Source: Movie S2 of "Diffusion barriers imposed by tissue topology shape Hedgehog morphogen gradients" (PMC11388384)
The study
The authors rebuild SHH signalling in cultured NIH3T3 mouse fibroblasts by mixing engineered SHH-producing "sender" cells with "receiver" cells carrying a fluorescent reporter. They ask how SHH travels between cells and what the secreted SHH-binding protein SCUBE1 does to this.

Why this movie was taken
To follow individual senders and receivers and their membrane protrusions (cytonemes) while senders are induced to make SHH, with 5% SCUBE1 conditioned medium added. Senders carry mTurquoise2 on the membrane and in the nucleus (shown cyan). Receivers carry mCherry on the membrane (shown red) and a Gli-driven, nuclear mCitrine reporter of SHH response (shown yellow). Unlabelled NIH3T3 cells fill the rest of the field, so the layer is confluent although dark areas look empty. Single panel, one image every 15 min for about 62 h; clock in hours:minutes; scale bar 50 µm.

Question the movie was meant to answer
Do receivers switch on the SHH reporter, when and which ones, and how close do senders and receivers, including their protrusions, come to each other over time?

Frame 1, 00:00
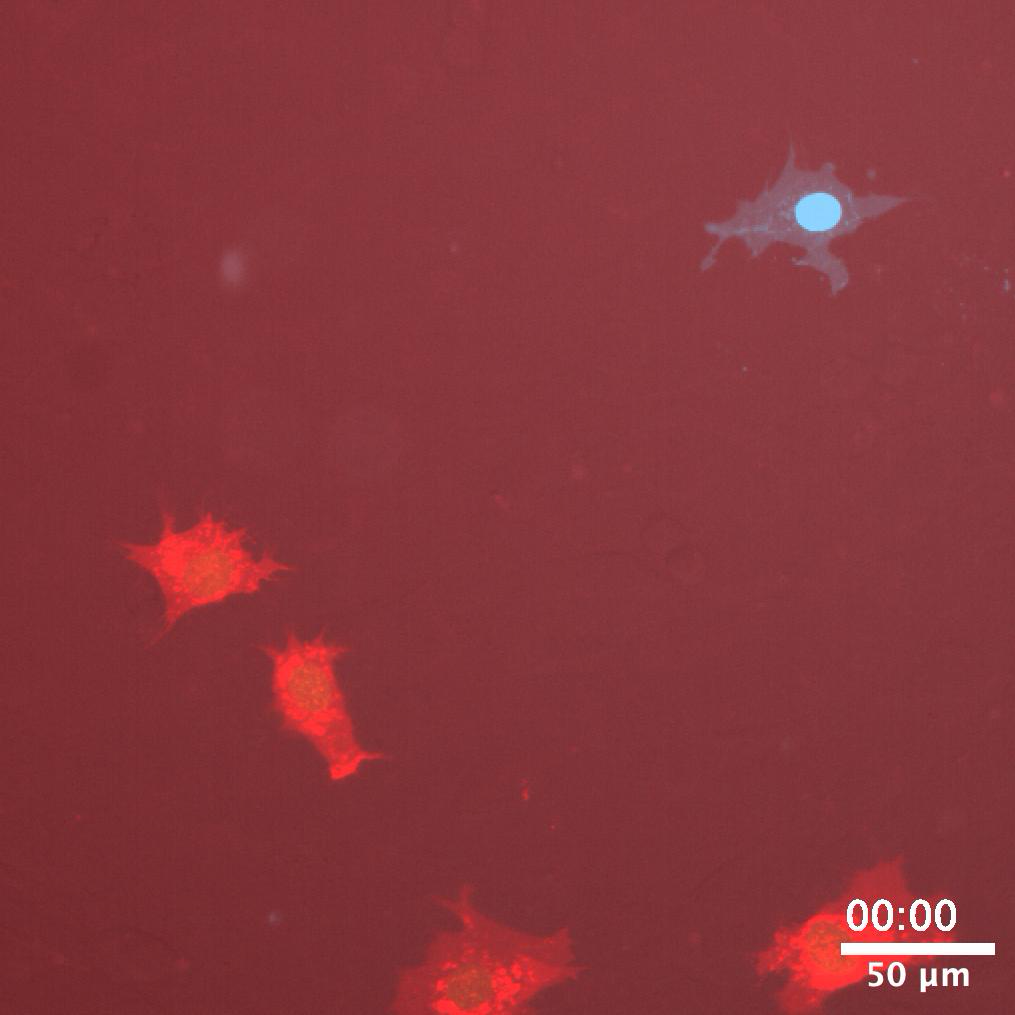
This co-culture splits SHH signalling into a source and a responder. The sender, marked by mTurquoise2, is being induced to make SHH, a ligand carrying cholesterol and palmitate that keep it tied to membranes. In other work, Dispatched is needed to free SHH, and SCUBE proteins are proposed to accept and chaperone it, although the exact handover is still debated (PMC12881369); here SCUBE1 comes from the added medium. At a receiver, SHH inhibits Patched, which frees Smoothened to activate Gli transcription factors, and these drive nuclear mCitrine. Because the reporter must be transcribed, translated and matured, it should lag ligand arrival by hours. The test is whether receivers respond only where cells or cytonemes touch, or also across a gap filled by unlabelled fibroblasts.

At the start, the pathway looks essentially off. All four receivers have bright mCherry membranes but only a faint nuclear signal, probably basal reporter activity or background, which sets the baseline. The single visible sender has a strongly labelled nucleus and a thin, spread body; its label identifies the cell but does not show SHH itself. Both cell types extend short, tapered protrusions, yet more than 150 µm separates the sender's visible tips from the nearest receiver. Finer protrusions, or senders outside the field, could be missed.

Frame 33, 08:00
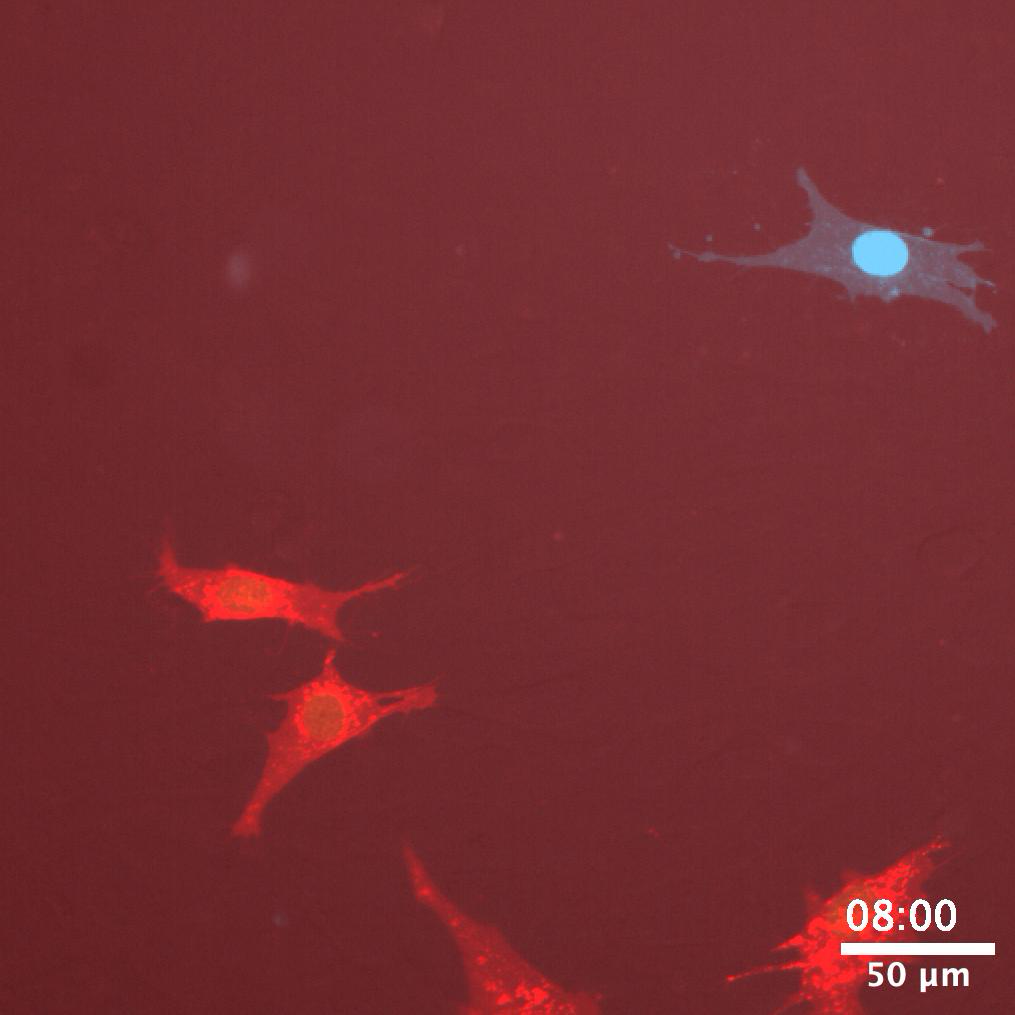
The receivers have not visibly switched on the pathway after 8 hours: nuclear mCitrine in the two left-hand receivers stays faint and close to baseline, while the two lower ones are hard to judge, near the field edge or behind the clock. This does not yet rule out SHH arrival. The sender must first make and process SHH, ligand must build up, and then the Gli-driven reporter must be made.

Meanwhile, the fibroblasts keep crawling and remodelling, probably through actin-driven extension and retraction. The upper left receiver's forward end touches its neighbour around 05:45–06:15, then becomes a long forked process by 06:45 and partly shortens; the neighbour repeatedly changes direction. The sender moves about 25 µm away from them, yet a thin trailing or exploratory process reaches back, leaving roughly 135 µm between the nearest visible tips. No sender-receiver contact is seen. A second sender, its body outside the field, pushes a process in from about 03:30, reaches the visible sender at 04:15–04:45 and pulls away again by about 05:15. The visible cell is therefore not the only source, and protrusion contacts here form and break within an hour, but only between cells of the same type.

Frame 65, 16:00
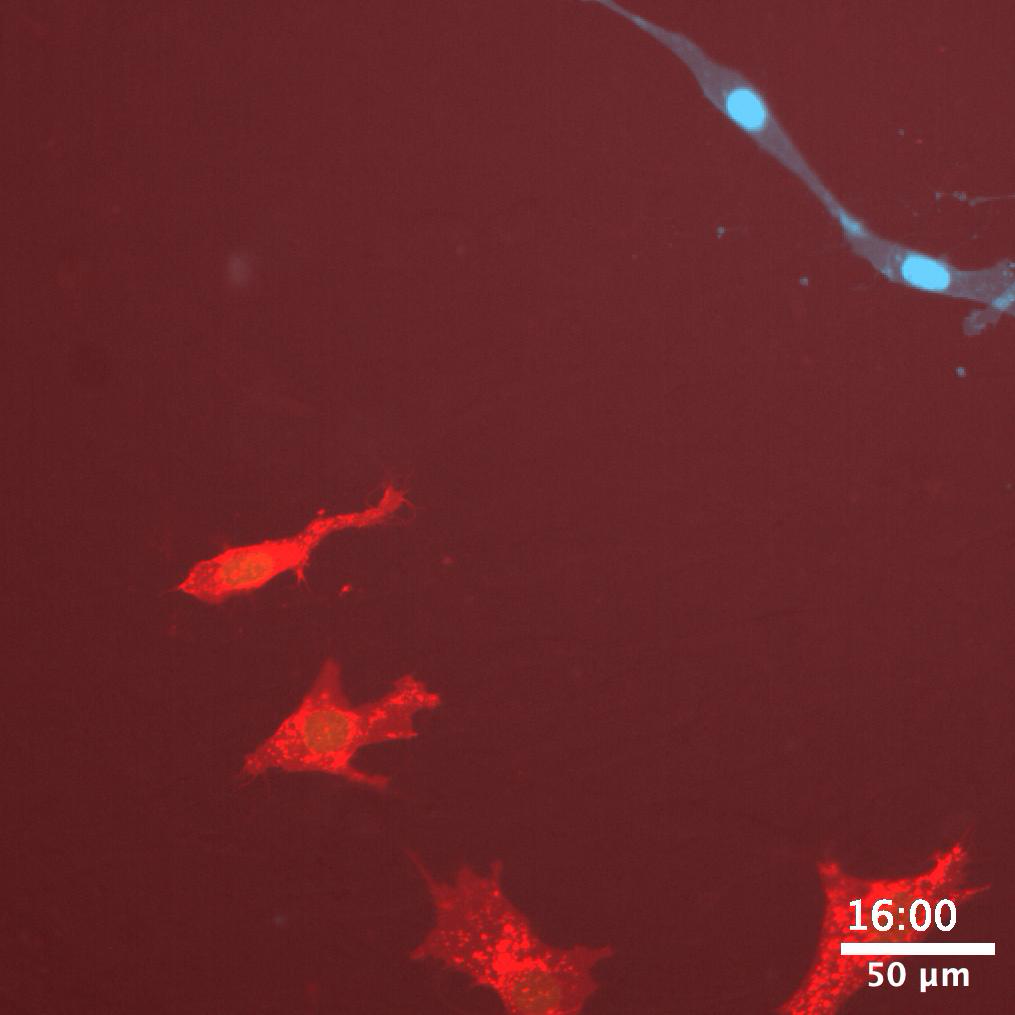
The visible SHH source doubles by division during this interval. The sender's nucleus changes shape and its body narrows at 09:15, the labelled chromatin forms a compact plate-like mass as the cell draws in at 09:30, and by 09:45 two rounded daughters sit side by side; by 10:00 they have separate nuclei and begin to respread. Both daughters inherit the sender label and presumably the inducible SHH. They then migrate apart until their nuclei lie about 80 µm apart at 16:00, with their stretched processes still meeting.

The receivers still show no convincing pathway activation; nuclear mCitrine stays faint in the two beside each other, and a faint nucleus is now visible in the lower central receiver. Sixteen hours without a clear rise suggests that too little SHH has reached them, or that the response is still developing.

The upper receiver first shortens, then from about 12:00 extends a process of roughly 40 µm toward the senders and keeps it. One image does not show that SHH guides it. The closest visible tips come to about 130 µm at 13:00–13:30, widening to about 160 µm by 16:00, so no contact is seen.

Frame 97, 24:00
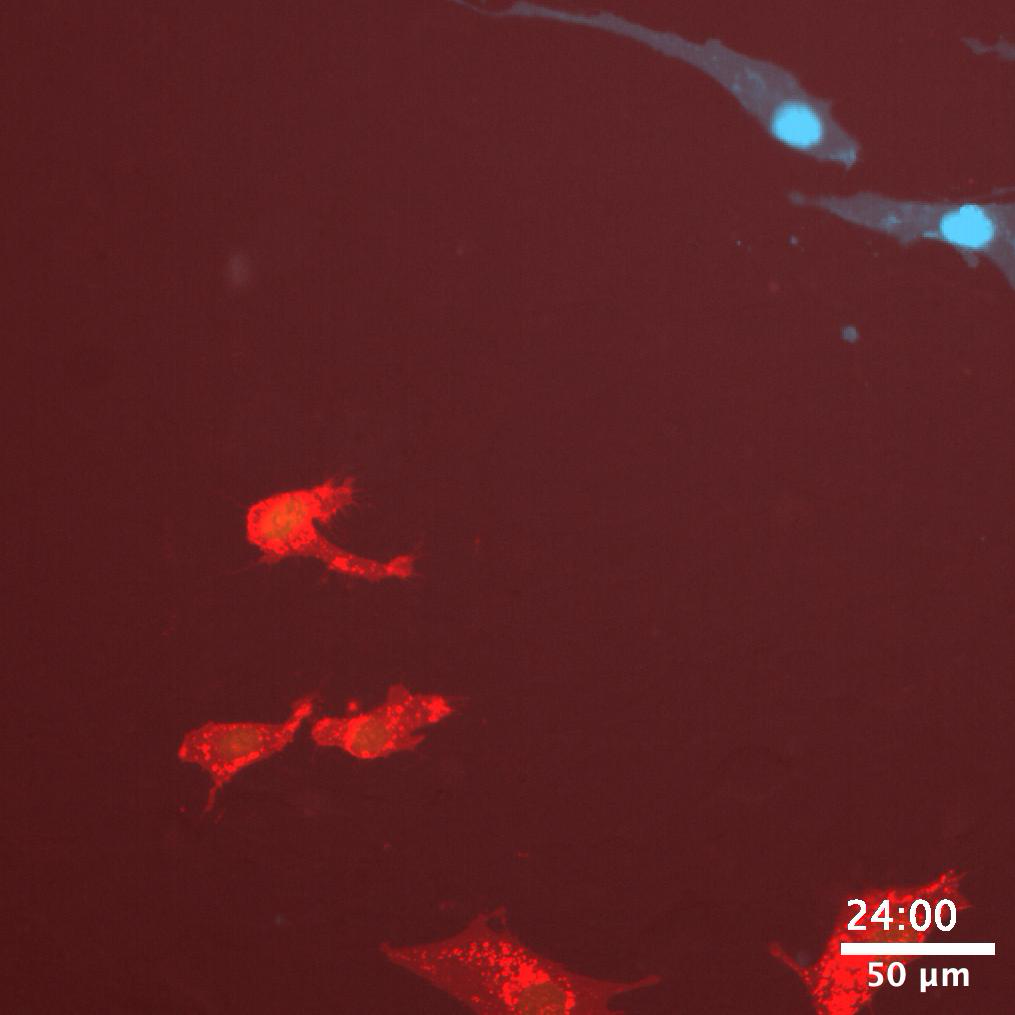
The upper receiver is probably just beginning to respond to SHH at 24 hours, while the others stay at baseline. Its nuclear mCitrine was steady through 22:00, then climbs by about a third in concentration by 24:00. The cell is compacting, which explains part of this, but the reporter summed over the nucleus also rises by about a fifth, and bright mCherry alone adds nothing to the mCitrine signal elsewhere in the cells. A response this early in its rise needs later images to confirm it.

A second receiver divides: it rounds up at 20:30, two nuclear masses are present at 20:45, and the daughters spread and pull apart until their nuclei lie about 43 µm apart. Each carries roughly half the mother's total nuclear reporter, as expected when existing protein is shared without strong new synthesis.

The upper receiver withdraws the sender-facing process it had kept since 12:00 and sends another toward its neighbour; their tips meet around 17:45–18:15 and part by 18:45. This weakens the idea of steady guidance toward the source. The two senders separate by 17:15. A process beside one of them thins to a thread at 17:00–17:45 and leaves its swollen tip behind as a detached, labelled fragment, showing that senders can shed membrane, although the fragment stays near them. The nearest visible sender and receiver tips remain roughly 155–165 µm apart, without contact.

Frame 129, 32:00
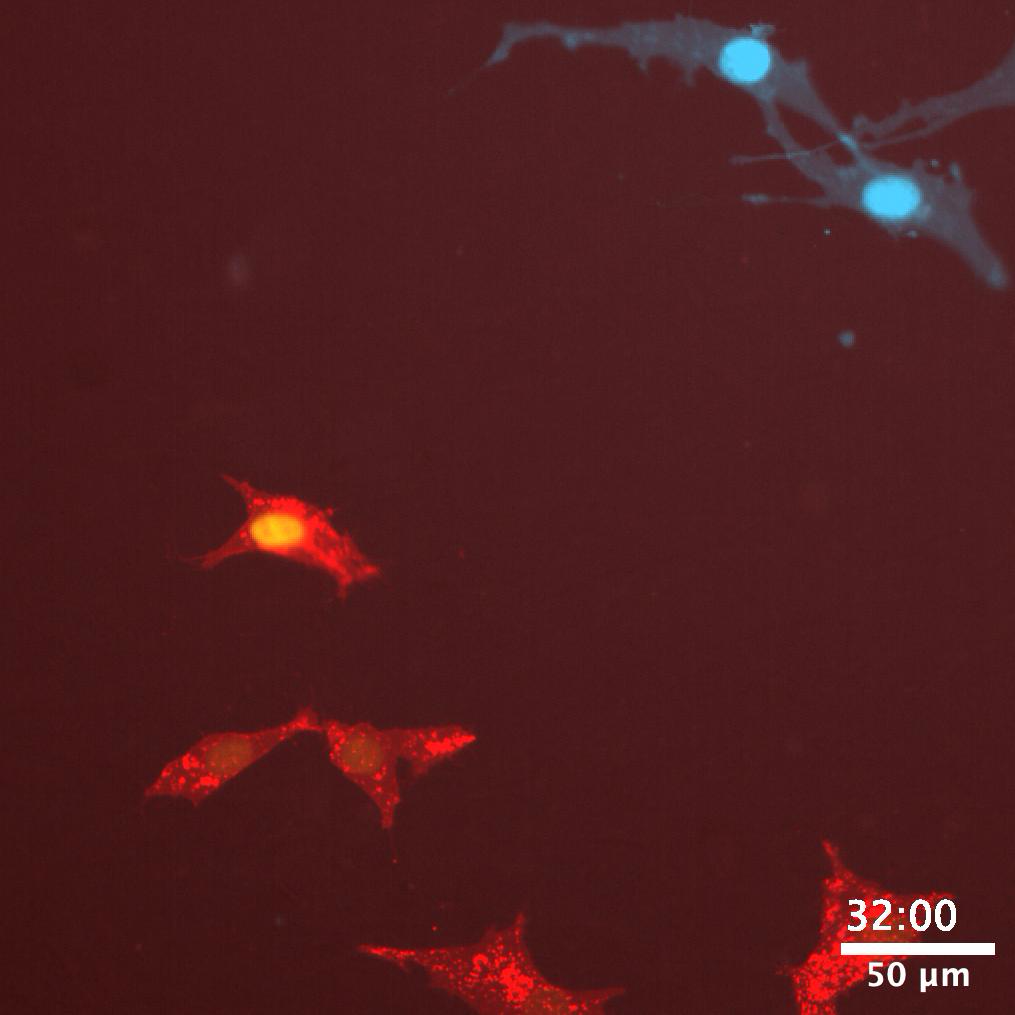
The upper receiver has now switched on the SHH reporter. Nuclear mCitrine climbs throughout this interval, from barely above baseline to about four times its 24:00 level, and is still rising at 32:00 although the nucleus keeps nearly the same area, so compaction cannot explain it. Gli-driven expression implies that ligand acted hours before the first rise, when visible sender and receiver tips were well over 100 µm apart. They are roughly 140–150 µm apart now, without visible contact, which favours soluble SHH, probably carried by SCUBE1. Unseen fine cytonemes or senders outside the field remain possible.

The two daughters stay near baseline until about 31:00 and have risen only slightly by 32:00, although they lie only about 75 µm from the responder and touch each other from 30:45. They are farther from the visible senders, but recent division may also matter: cells resorb the primary cilium, where Smoothened signals, before mitosis and must regrow it (PMC4393111). The lower central receiver, over 200 µm from visible sender tips, shows no rise while its nucleus remains in view at the edge.

The source may also be growing: a third sender moves partly into the field around 29:00–29:30 and its processes cross a neighbouring sender's.

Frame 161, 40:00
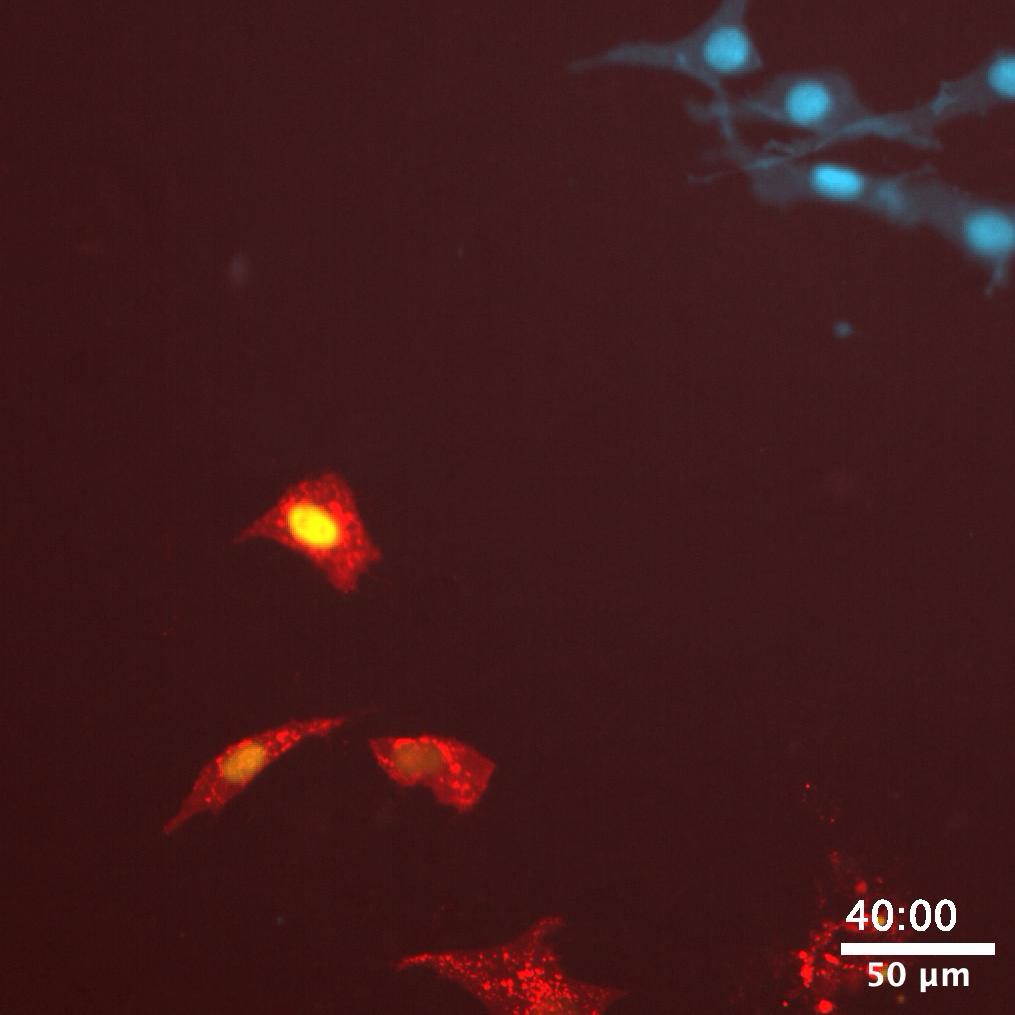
SHH signalling now shows in both daughters, but very unequally. The left daughter's nuclear mCitrine, already creeping up at the start of the interval, steepens from about 34:00 and has more than quadrupled by 40:00. The right daughter rises steadily too, by only about half. The upper responder climbs until about 36:30 and then levels off, partly because its brightest nuclear regions reach the top of the display. The sisters began to rise within about an hour of each other, ten hours after their shared birth, so the striking difference is in strength more than in timing. The right daughter's nucleus also lies nearer the visible senders, so distance does not explain it; ciliation, cell-cycle state or reporter expression might. The responding daughter stays about 200 µm from visible sender tips and the upper receiver about 135–150 µm, which again favours soluble ligand.

The source is expanding: one sender rounds at 34:00 and has two nuclei by 34:30, and another rounds at 37:15 and has divided by 38:15, giving five visible senders with the one entering from the edge. More producers could raise ambient SHH.

The lower right receiver abruptly contracts at 37:00 and within about 30–45 min breaks into mCherry blebs and puncta with bright nuclear fragments, probably dying. Until then its nucleus showed no clear reporter rise.

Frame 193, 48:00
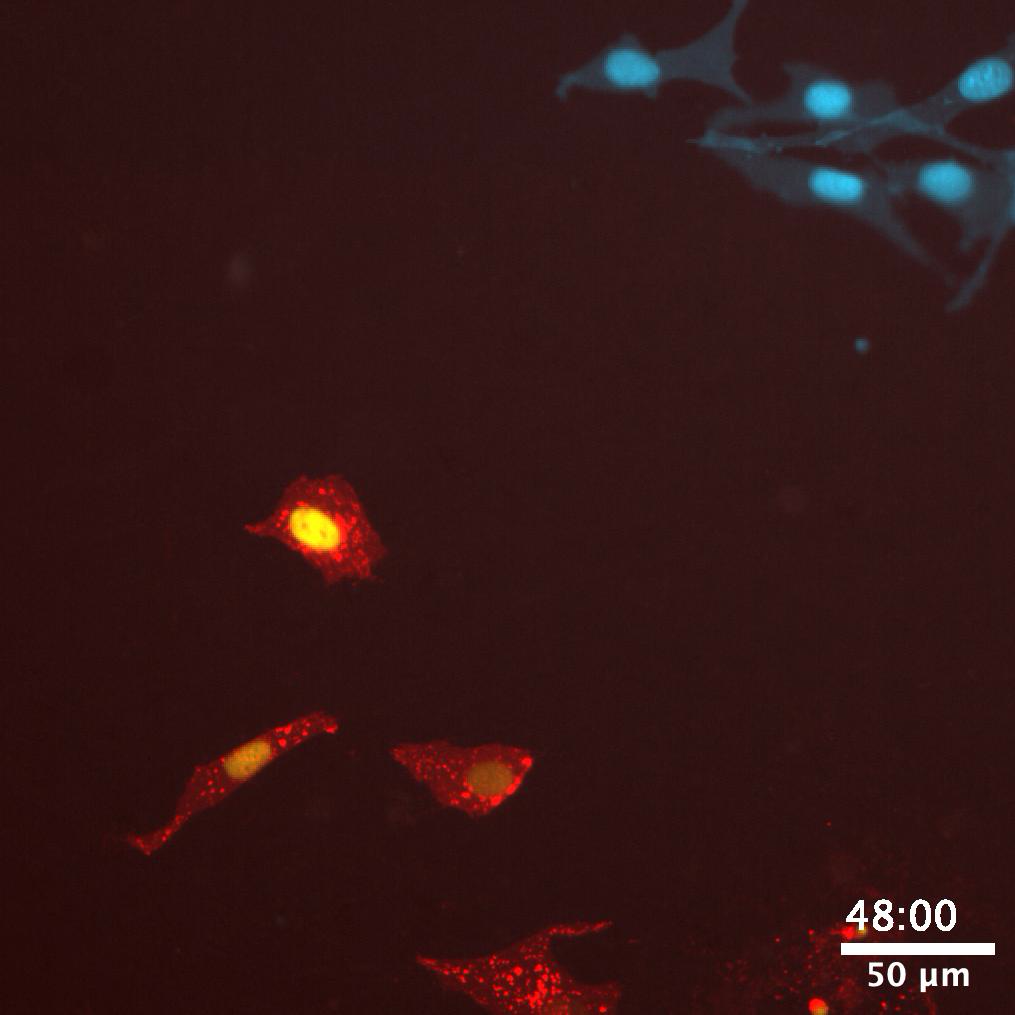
The SHH response is maturing at three different levels. The upper receiver keeps its intense nuclear mCitrine. Its left neighbour still climbs until about 41:30–42:00, then settles slightly lower. The right daughter remains weakest but keeps rising slowly until about 47:00, gaining over a third since 40:00. This is more reporter in the nucleus, not just thinner mCherry around it, and it makes this cell a weak responder rather than a non-responder. A plateau could mean that reporter synthesis balances loss, or that stable mCitrine persists after signalling weakens. Feedback through Gli-induced Patched is possible, but in other work NIH3T3 cells kept raising SHH target transcripts for 48 h (PMC4396374). The movie cannot separate these.

The right daughter shifts its nucleus about 24 µm toward the senders' side, mostly by 44:00, and the sisters' tips end about 20 µm apart. Its weak response still argues against distance as the main determinant.

The leading sender moves its nucleus about 30 µm into its forward process, but the tip hardly advances, leaving roughly 140 µm to the upper receiver. The other senders gather and overlap one another, so their visible contacts are sender-to-sender, not sender-to-receiver. The fragmented receiver's debris fades and disperses, supporting death.

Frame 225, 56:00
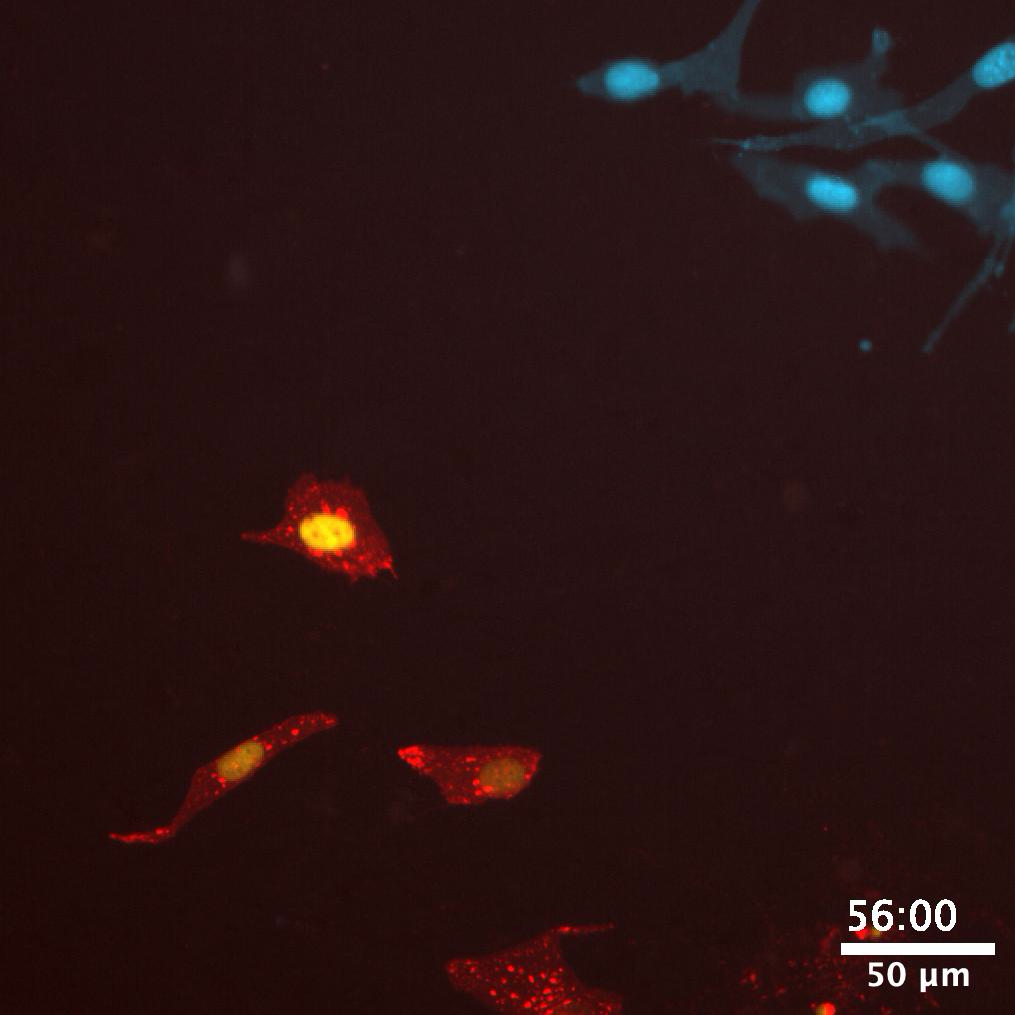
The SHH response has passed its peak in all three scorable receivers. Between 48:00 and 56:00 nuclear mCitrine falls by about a tenth in the upper receiver and slightly more in the left daughter; the right daughter slips by only about a twentieth and is not rising further. The sisters therefore stay about twofold apart. A slow, shared decline could mean that synthesis has dropped below reporter loss, or that repeated imaging bleaches mCitrine; it does not show that the pathway has switched off, and the order of response, upper, then left, then right, is unchanged.

The cells now crawl little: their nuclei mostly shift by only a few micrometres, and none visibly divides. Crowding by unlabelled fibroblasts may restrain them. Protrusions remain active, however. One sender process at the field edge grows about 15–20 µm toward the receivers by 50:00 and then stalls, still ending roughly 180 µm from the right daughter, while a neighbouring one retracts. The left daughter extends its far process away from the senders. The leading sender's tip withdraws slightly, leaving about 145 µm to the upper receiver. The response thus persists without visible sender-receiver contact, still consistent with soluble SHH.

